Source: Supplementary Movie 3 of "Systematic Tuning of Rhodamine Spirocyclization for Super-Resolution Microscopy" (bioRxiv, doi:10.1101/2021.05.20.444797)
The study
The authors chemically modify rhodamine dyes, which exist in an equilibrium between an open, fluorescent form and a closed, non-fluorescent form. They attach the dyes to self-labelling protein tags (HaloTag, SNAP-tag) and test them in cells for different kinds of fluorescence microscopy.

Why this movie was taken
It is part of the test of compound 33, a HaloTag probe made from tetramethylrhodamine (TMR) with a trifluoroethylamide group, in single-molecule localization microscopy. The cells are fixed human U-2 OS cells in which Nup96, a protein of the nuclear pore complex, is endogenously tagged with HaloTag; for the paper's images they were labelled with 33 (1 µM) overnight. No short-wavelength irradiation or additive was used. These are raw camera frames in one greyscale panel, bright where the dye emits light. The stated frame rate is 100 frames per second; the file appears to contain repeated frames, so its exact real duration is uncertain. No clock is printed. Scale bar 10 µm.

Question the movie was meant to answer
How does the fluorescence of the probe on the tagged protein behave from frame to frame under these conditions?

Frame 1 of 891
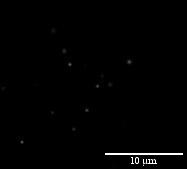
The nuclear envelope of a fixed U-2 OS cell carries many nuclear pores, the channels through which proteins and RNA pass between nucleus and cytoplasm. Nup96 belongs to the Y-complex, the scaffold that forms the pore's cytoplasmic and nuclear rings; from other work, each pore holds 32 copies, in eight-fold symmetry. Here each copy carries a HaloTag, which bonds covalently to the chloroalkane ligand of the dye, and fixation holds the scaffold still, so changes in signal should come from dye chemistry rather than protein movement. In the closed form, the amide nitrogen has attacked the xanthene core, breaking its conjugation, so the dye is dark; ring opening restores absorption and emission. The movie tests whether single dyes switch on spontaneously, without short-wavelength activation, and rarely enough to be located one by one.

At this moment the labelled population is almost entirely dark: only about a dozen isolated spots emit across a field more than 20 µm wide, too few to outline a nucleus or a pore. Each is probably one open dye on a Nup96, though one frame cannot exclude several dyes or nonspecifically bound probe. The fainter, broader spots may lie out of focus or have emitted for only part of the exposure.

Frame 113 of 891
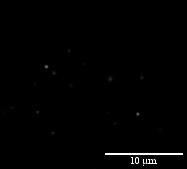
The dyes on Nup96 are blinking: every clear emitter from the start has gone dark, and a different sparse set now shines at other places. Because HaloTag holds the dye covalently and the cell is fixed, this turnover probably reflects closed dyes opening on their tags while open ones close again or bleach, not pores moving. The disappearance of a spot cannot by itself separate closing from bleaching.

Each burst is very short. Camera images seem to be stored about twice each, and only about a quarter of clear emitters are still lit in the next distinct image and under a tenth in the one after, so most dyes stay open for about one exposure, roughly 10 ms at the stated rate. The number emitting swings between about three and sixteen but averages just under ten, as expected when few molecules switch independently. There is no steady loss, so dark dyes are still replenishing the emitters without short-wavelength light. An elongated spot midway was probably two neighbouring dyes open together, an overlap that would blur localization.

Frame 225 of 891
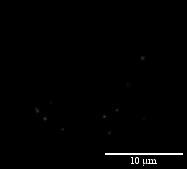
The dyes on Nup96 remain in sparse turnover, averaging just under ten emitters with no sustained decline. The slightly dimmer set now looks like chance: one nuclear patch, now almost silent, held several clear emitters 19 frames earlier, so its dyes had not simply run out.

A U-2 OS nucleus carries about 3,000 pores on average in other work [PMC6169833], or nearly 100,000 Nup96 copies. Even if only half face the focus, well under 0.1% of dyes would be open at once if labelling is nearly complete. The trifluoroethyl group probably sets this balance: by withdrawing electrons from the amide nitrogen, it would weaken ring closure enough for rare openings.

One site early in the interval emits again within about 0.2 µm. Bursts last only one or two exposures, so this is not one dye staying open; it could be the same dye reopened, or another on the same or a neighbouring pore. The elongated spot now visible probably combines two nearby open dyes.

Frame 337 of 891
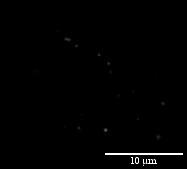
The dyes on Nup96 keep opening in brief, independent bursts, and the dark reserve shows no sign of running out. The number open averages between nine and ten, though single moments range from four, near frame 263, to sixteen. A central nuclear patch about 10 µm wide goes almost silent midway and then fills with several clear emitters, as expected if its dyes were closed rather than bleached.

Taken together, the bursts so far fill an oval about 20 by 15 µm, the footprint of one whole nucleus, with few outside it. They are no denser at its edge than inside, so the focus probably lies on a flat face of the nuclear envelope, where pores are seen end-on, and most emitting dye is on the nucleus as Nup96 labelling predicts. The chain of emitters now crossing the nucleus may be chance alignment.

The elongated spot probably joins two dyes about 0.4 µm apart. From other work, a Nup96 ring is only about 0.11 µm across [PMC10432550], so these would sit on different pores. Copies within one ring lie closer still, which is why their dyes must emit at different times to be resolved.

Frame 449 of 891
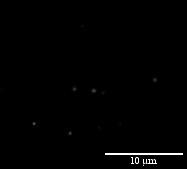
The dyes on Nup96 are still opening and closing sparsely, and one site now gives better evidence that a single pore can emit more than once. A dye lights up at frame 374 in the lower middle of the emitting area, the site is dark at both intervening samples, and an emitter returns within about 0.1 µm at frame 430. That offset is roughly one pore's width, so either the same dye closed and reopened or a second Nup96 copy in the same pore took its turn; a neighbouring pore remains possible.

The chain of emitters seen earlier does not recur, which supports chance alignment. About ten to a dozen dyes emit through most of the interval, but now only six are clear, with a few faint ones. Independent switching can produce such a dip, and one sample cannot establish bleaching: the now nearly silent upper region held several open dyes 19 frames earlier.

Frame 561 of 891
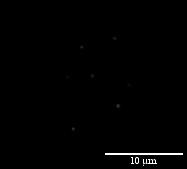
The dyes on Nup96 keep switching sparsely, but fewer are open at once than earlier: about eight on average, against nearly ten in each stretch before. The upper nuclear region that had gone nearly silent lights up again by frame 468, so its dyes were not exhausted, and single moments still range from three to seventeen. The lower average across the whole stretch is harder to put down to chance. Each burst is as bright and as compact as before, which argues against a dimmer laser or lost focus, so some dyes have probably bleached or entered a long dark state.

At frame 542 the lower half of the emitting area is almost silent; two dyes open there by the current frame. One lies within about 0.2 µm of a bright emitter at frame 505, with the site dark at both samples between. Reopening, a second copy in that pore or a neighbouring pore would all fit. The faint emitters probably opened for only part of an exposure or lie out of focus.

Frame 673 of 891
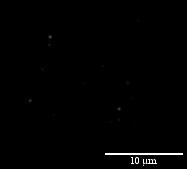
The dyes on Nup96 are still renewing the sparse set of emitters, but at the reduced level reached in the last stretch. Sampled counts dip to six or seven and climb again to about a dozen, mostly faint, yet the average stays between eight and nine, below the nearly ten of the earlier stretches. These swings are the scatter expected of independent openings, so the latest rise is not a recovery of the pool, and a small loss of usable dye remains likely.

In the lower right of the nucleus, dyes fire at frames 561, 598, 636 and 673 within a patch about 1 µm wide, with no clear emitter there at the samples between. Their positions differ by roughly 0.4 to 1.1 µm, several times a pore's width, so these are probably dyes on different neighbouring pores rather than one dye reopening. Because they open at different times, each can be located separately. The upper region, empty at frame 636, emits again by 654, so its dyes were probably closed rather than spent.

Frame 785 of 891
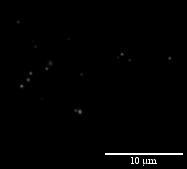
The dyes on Nup96 still hold a working reserve: roughly fifteen are now open, about nine or ten of them clear, among the fullest samples so far. The count starts near a dozen, falls to about seven, recovers to eleven, falls to seven or eight, then roughly doubles. This peak is a chance swing rather than a rebound, since the average across the interval is between eight and nine, still below the nearly ten of the first half. A small earlier loss of dye therefore stands, but it is not visibly deepening.

On the left side of the emitting area, one site fires at frames 710, 748 and 785 within about 0.25 µm and is dark at both samples between; bursts also appeared there around frames 113, 132 and 287. The emission at 748 is elongated and bright, probably two dyes open together, so at least two copies, likely on neighbouring pores, seem to contribute; reopening of one dye would also fit.

The lower right, which held about half a dozen emitters at frame 729, is silent now, while five emitters line up on the left. Both patterns suit independent openings.

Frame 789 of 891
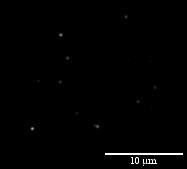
The dyes on Nup96 open for only about one or two camera exposures, so almost the whole emitting set turns over within four frames. All five aligned emitters on the left of the nucleus are dark by frame 787, and most bright emitters at 788 have no counterpart just before. The current frame repeats 788. If each distinct image is one exposure, these bursts last roughly 10 to 20 ms at the stated rate. A similar on-time, about 10 ms, is reported for another spontaneously blinking rhodamine on HaloTag in fixed cells [PMC13167466].

Two sites are faint at 785, clear at 787 and dark at 788, suggesting dyes that opened partway through an exposure and soon closed or bleached. This supports partial exposure as a source of faint spots, though compression could leave some traces. Below the centre, one dye stays open from 787 to 788 while a second appears about 0.35 µm away, probably on a neighbouring pore.

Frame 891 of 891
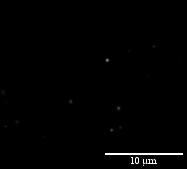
The dyes on Nup96 are still taking brief turns in the open form as the movie ends, so the dark reserve outlasts the recording without short-wavelength activation. Single moments range from three to fourteen open dyes, and now four or five are clear alongside about seven faint ones. The average is about eight, roughly 17% below the opening stretch, while single bursts remain as bright and compact. A mild loss, probably by bleaching, therefore accompanies the renewal, though a long dark state would look the same.

One site in the upper left gives the tightest repeat yet: a dye shines at frame 789, is dark at the next two samples, and an emitter returns at 840 within about 0.05 µm, less than a pore's width. Over the whole movie about half of the clear bursts share a site within 0.1 µm with another at a different time, three times what shuffled positions give. Such repeats are therefore mostly real, from one dye reopening or another Nup96 copy in that pore. A second emitter about 0.5 µm away probably belongs to a neighbouring pore.

The dyes thus stay sparse enough for most to be located singly, with occasional close pairs, and pore positions would emerge only by accumulating many such bursts.

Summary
Nup96 forms part of the nuclear pore scaffold, and each tagged copy can hold one dye covalently through HaloTag. Fixation keeps the pores still, so changing signal probably reports dye chemistry: closed dyes are dark, and a dye shines when its ring opens. At frame 1 about a dozen dyes emit; by frame 113 every clear one has gone dark and others shine elsewhere. This turnover never stops. About 70% of clear bursts last one distinct image and 21% last two, roughly 10–20 ms at the stated rate. Images seem to be stored about twice each, so the recording probably spans about 4.5 s. Single moments range from two to eighteen open dyes, but the average falls only mildly, from nearly ten before frame 449 to about eight afterwards, about 15%. Added together, the bursts fill an oval about 21 by 16 µm, the footprint of one nucleus seen face-on, and about 94% of them fall inside it.

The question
The probe blinks: brief, sparse, mostly well-separated bursts appear at changing sites, without short-wavelength light. The movie answers this clearly at the level of behaviour. Frames 785 to 789 show near-complete turnover, and frames 1, 225, 561, 785 and 891 show different sparse sets. The dark reserve outlasts the recording, but with a small loss: counts fall while single bursts stay as bright and compact, which points to bleaching or a long dark state rather than lost focus or a dimmer laser. The companion movie of the same dye on Cep41 shows equally short bursts at higher density and also declines mildly. The movie answers only partly why dyes switch. Closing, bleaching and other dark states look alike when a spot disappears, and no varied excitation tests whether opening is purely thermal. Single frames cannot prove that each spot is one dye on Nup96, and no pore ring is resolved.

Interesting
First, sites fire again far more often than chance. About 53% of clear bursts share a site within 0.1 µm with another at a different time, against 17% for shuffled positions; frames 789 and 840 agree within about 0.05 µm. The excess is confined to about a pore's width and hardly changes with delay, so fixed pores with many copies probably account for much of it, though one dye reopening is not excluded. Confidence is high that repeats mark real sites, low for which mechanism. Labelling so sparsely that most pores carry one dye would separate them.

Second, whole regions fall silent and recover, as the upper nucleus does between frames 449 and 468. Independent switching suffices: the emitter count varies as expected for random independent events, and three bands of the nucleus are empty about as often as chance predicts (39, 9 and 23 images against about 38, 15 and 25).

Third, about half of the emitters are faint, a share that hardly changes from start to end. Faint spots lie on the nucleus as often as bright ones, so nonspecific dye is unlikely to explain most of them. Bursts lasting at least three images are usually dimmer at their ends, which supports partial exposure with moderate confidence; pores out of focus could add to it. Faster exposures and three-dimensional localization would separate these.

